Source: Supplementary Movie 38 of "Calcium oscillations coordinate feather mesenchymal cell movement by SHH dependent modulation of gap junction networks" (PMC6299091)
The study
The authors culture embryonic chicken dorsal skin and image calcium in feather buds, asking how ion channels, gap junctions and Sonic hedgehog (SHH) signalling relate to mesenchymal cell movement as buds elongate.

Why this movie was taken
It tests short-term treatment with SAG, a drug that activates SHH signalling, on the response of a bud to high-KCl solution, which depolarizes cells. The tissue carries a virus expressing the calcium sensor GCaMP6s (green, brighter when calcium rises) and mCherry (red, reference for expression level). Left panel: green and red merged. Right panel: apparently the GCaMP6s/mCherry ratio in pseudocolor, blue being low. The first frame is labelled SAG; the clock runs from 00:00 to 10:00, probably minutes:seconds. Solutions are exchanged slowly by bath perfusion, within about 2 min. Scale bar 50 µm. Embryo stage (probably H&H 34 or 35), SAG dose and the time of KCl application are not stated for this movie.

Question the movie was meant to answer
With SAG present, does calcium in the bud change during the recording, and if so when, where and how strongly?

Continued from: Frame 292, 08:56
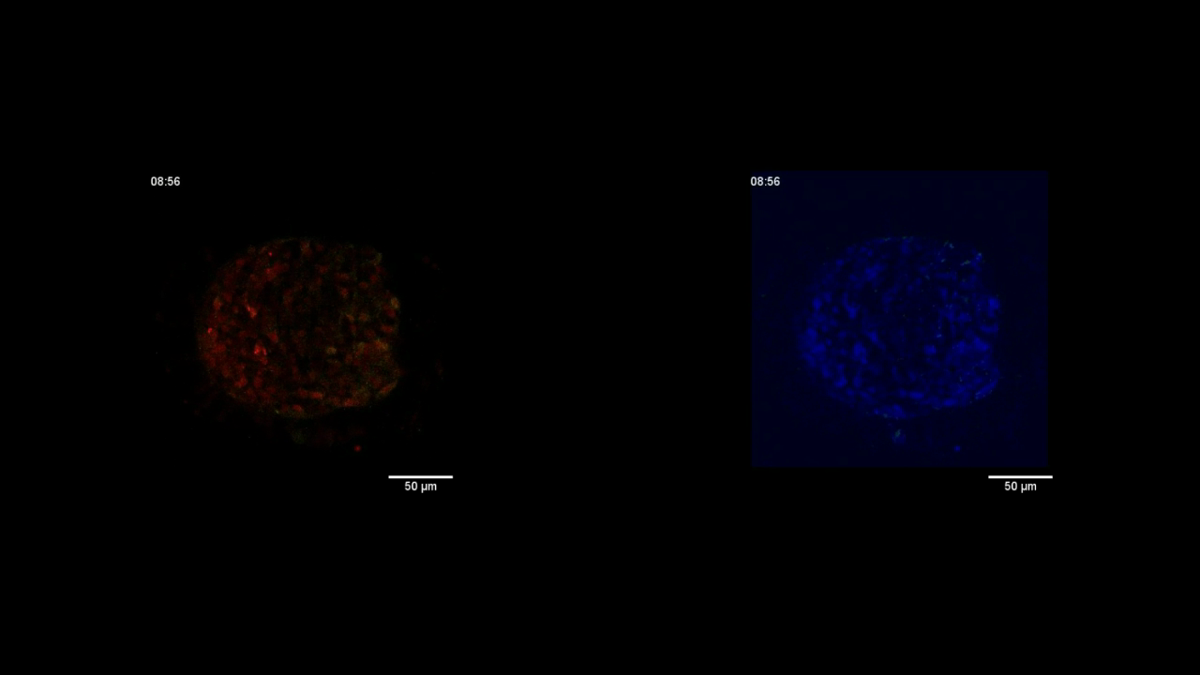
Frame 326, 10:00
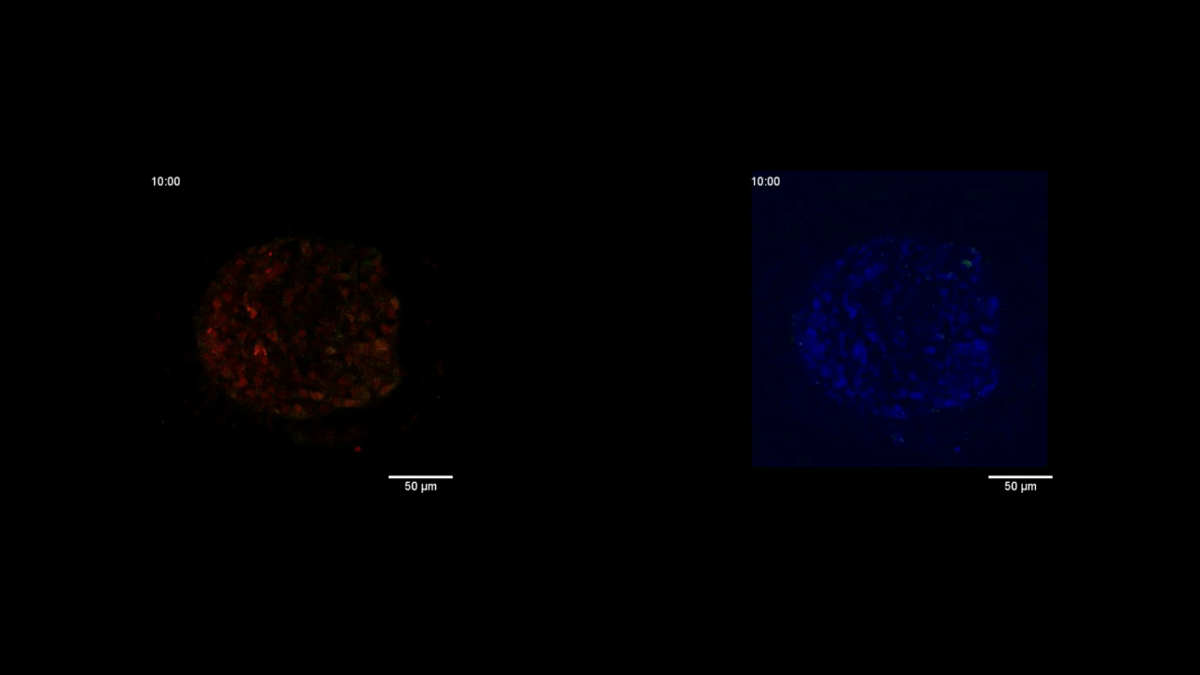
The bud stays near calcium rest to the end of the recording, with isolated cells still active. Near the upper end of the straight edge, one patch about 10 µm long rises within about five seconds of 09:14, holds until about 09:45 and is weakening at 10:00. GCaMP6s increases several-fold with steady mCherry, so this is probably a real transient in one cell. Arising over three minutes after the KCl label disappeared and lasting tens of seconds, it resembles the events seen under SAG alone, so spontaneous store release or brief entry is likelier than leftover depolarization. Its neighbours stay quiet, so any coupling does not spread it.

Overall, SAG alone brought no bud-wide calcium rise. KCl with SAG was followed, after about a minute, by a reversible rise through the whole mesenchymal core, strongest and longest on the straight side and weakest and briefest on the rounded side, consistent with depolarization-opened calcium channels. Other buds in this study also respond to KCl without SAG, and a bud in cyclopamine, which blocks the pathway, shows the same one-sided pattern. So SAG is not needed for the response or its asymmetry; whether it changes their size needs matched, replicated buds.

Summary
Feather-bud mesenchymal cells keep resting calcium low by balancing entry and storage against removal. KCl depolarizes them and can open voltage-gated calcium channels, while gap junctions may help neighbours respond together. Under SAG alone, the GCaMP6s/mCherry ratio stayed low across the mesenchymal core, apart from single-cell events near 01:40 and 02:41; two cells in the surrounding ring, probably epithelium, also fired at 00:38. The label changed to KCl+SAG at about 03:00. From about 04:00 calcium rose, first low on the straight side, and soon through the whole core: every region reached half of its own rise between about 04:38 and 04:52, without an inward front. The response was steeply graded, with the ratio about doubling at the rounded edge and rising six- to sevenfold on the straight side. The rounded edge peaked near 05:00 and had lost half its rise by about 05:55, before the label disappeared near 06:04. The straight side peaked near 05:35 and was half recovered at about 07:10. The core was nearly at rest by 08:56. One more isolated event began near 09:15. The reversal fits depolarization-driven entry, with inactivation or removal starting the decline and washout completing it, but store release could contribute.

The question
Yes: calcium rises strongly and reversibly with SAG present, but only after KCl is added. The frame at 00:00 shows the low baseline; 04:29 shows the early rise, strongest on the straight side; 05:25 shows it near maximum, with many spots at the top of the uncalibrated ratio scale; 06:51 shows partial recovery; 10:00 shows near rest except for one patch. The movie answers when and where clearly, and how strongly only in relative terms. It does not show what SAG contributes: SAG may have been present before the clock started, and this is one bud. Buds without SAG in the study's other movies also respond to KCl, weakly to strongly depending on stage, and so does a bud in cyclopamine, an SHH-pathway blocker, so brief SHH activation is not required. The calcium source is untested here, although the study's caption for a nifedipine movie reports a reduced KCl response, which supports voltage-gated entry.

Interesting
1. The response differs across the core in size and duration much more than in timing: rounded-side cells rise with the others but less, and recover first. That argues against late KCl arrival and for regional differences in calcium channels, their inactivation or calcium clearance. I am confident of the pattern, less of its cause. It is not specific to SAG, since a cyclopamine-treated bud and an untreated younger bud are also one-sided. Ionomycin to check the sensor, voltage imaging, and mapping of channels and pumps against bud orientation would separate the causes.

2. Single cells show calcium events before, during and after KCl. In the core they do not visibly spread, but in the surrounding ring two events, at 00:38 and 06:59, each involved two spots about 13 µm apart, one brightening a few seconds after the other. These may be spontaneous store release or brief entry, perhaps relayed between epithelial neighbours. I am fairly confident of the ring events and moderately of the others, as shifts of the imaged plane could mimic some. Faster volumetric imaging, gap-junction block and store depletion would test this.

3. Recovery takes over two minutes, runs in order from the rounded to the straight side, and differs between neighbours; one straight-side cell rebounds from about 08:14 to 08:31. The regional order is certain; single-cell differences between about 06:10 and 07:40 are less so, because the imaged plane shifted. Simultaneous voltage and calcium imaging during rapid washout, with pump or channel blockers, could show whether residual entry or clearance sets the pace.

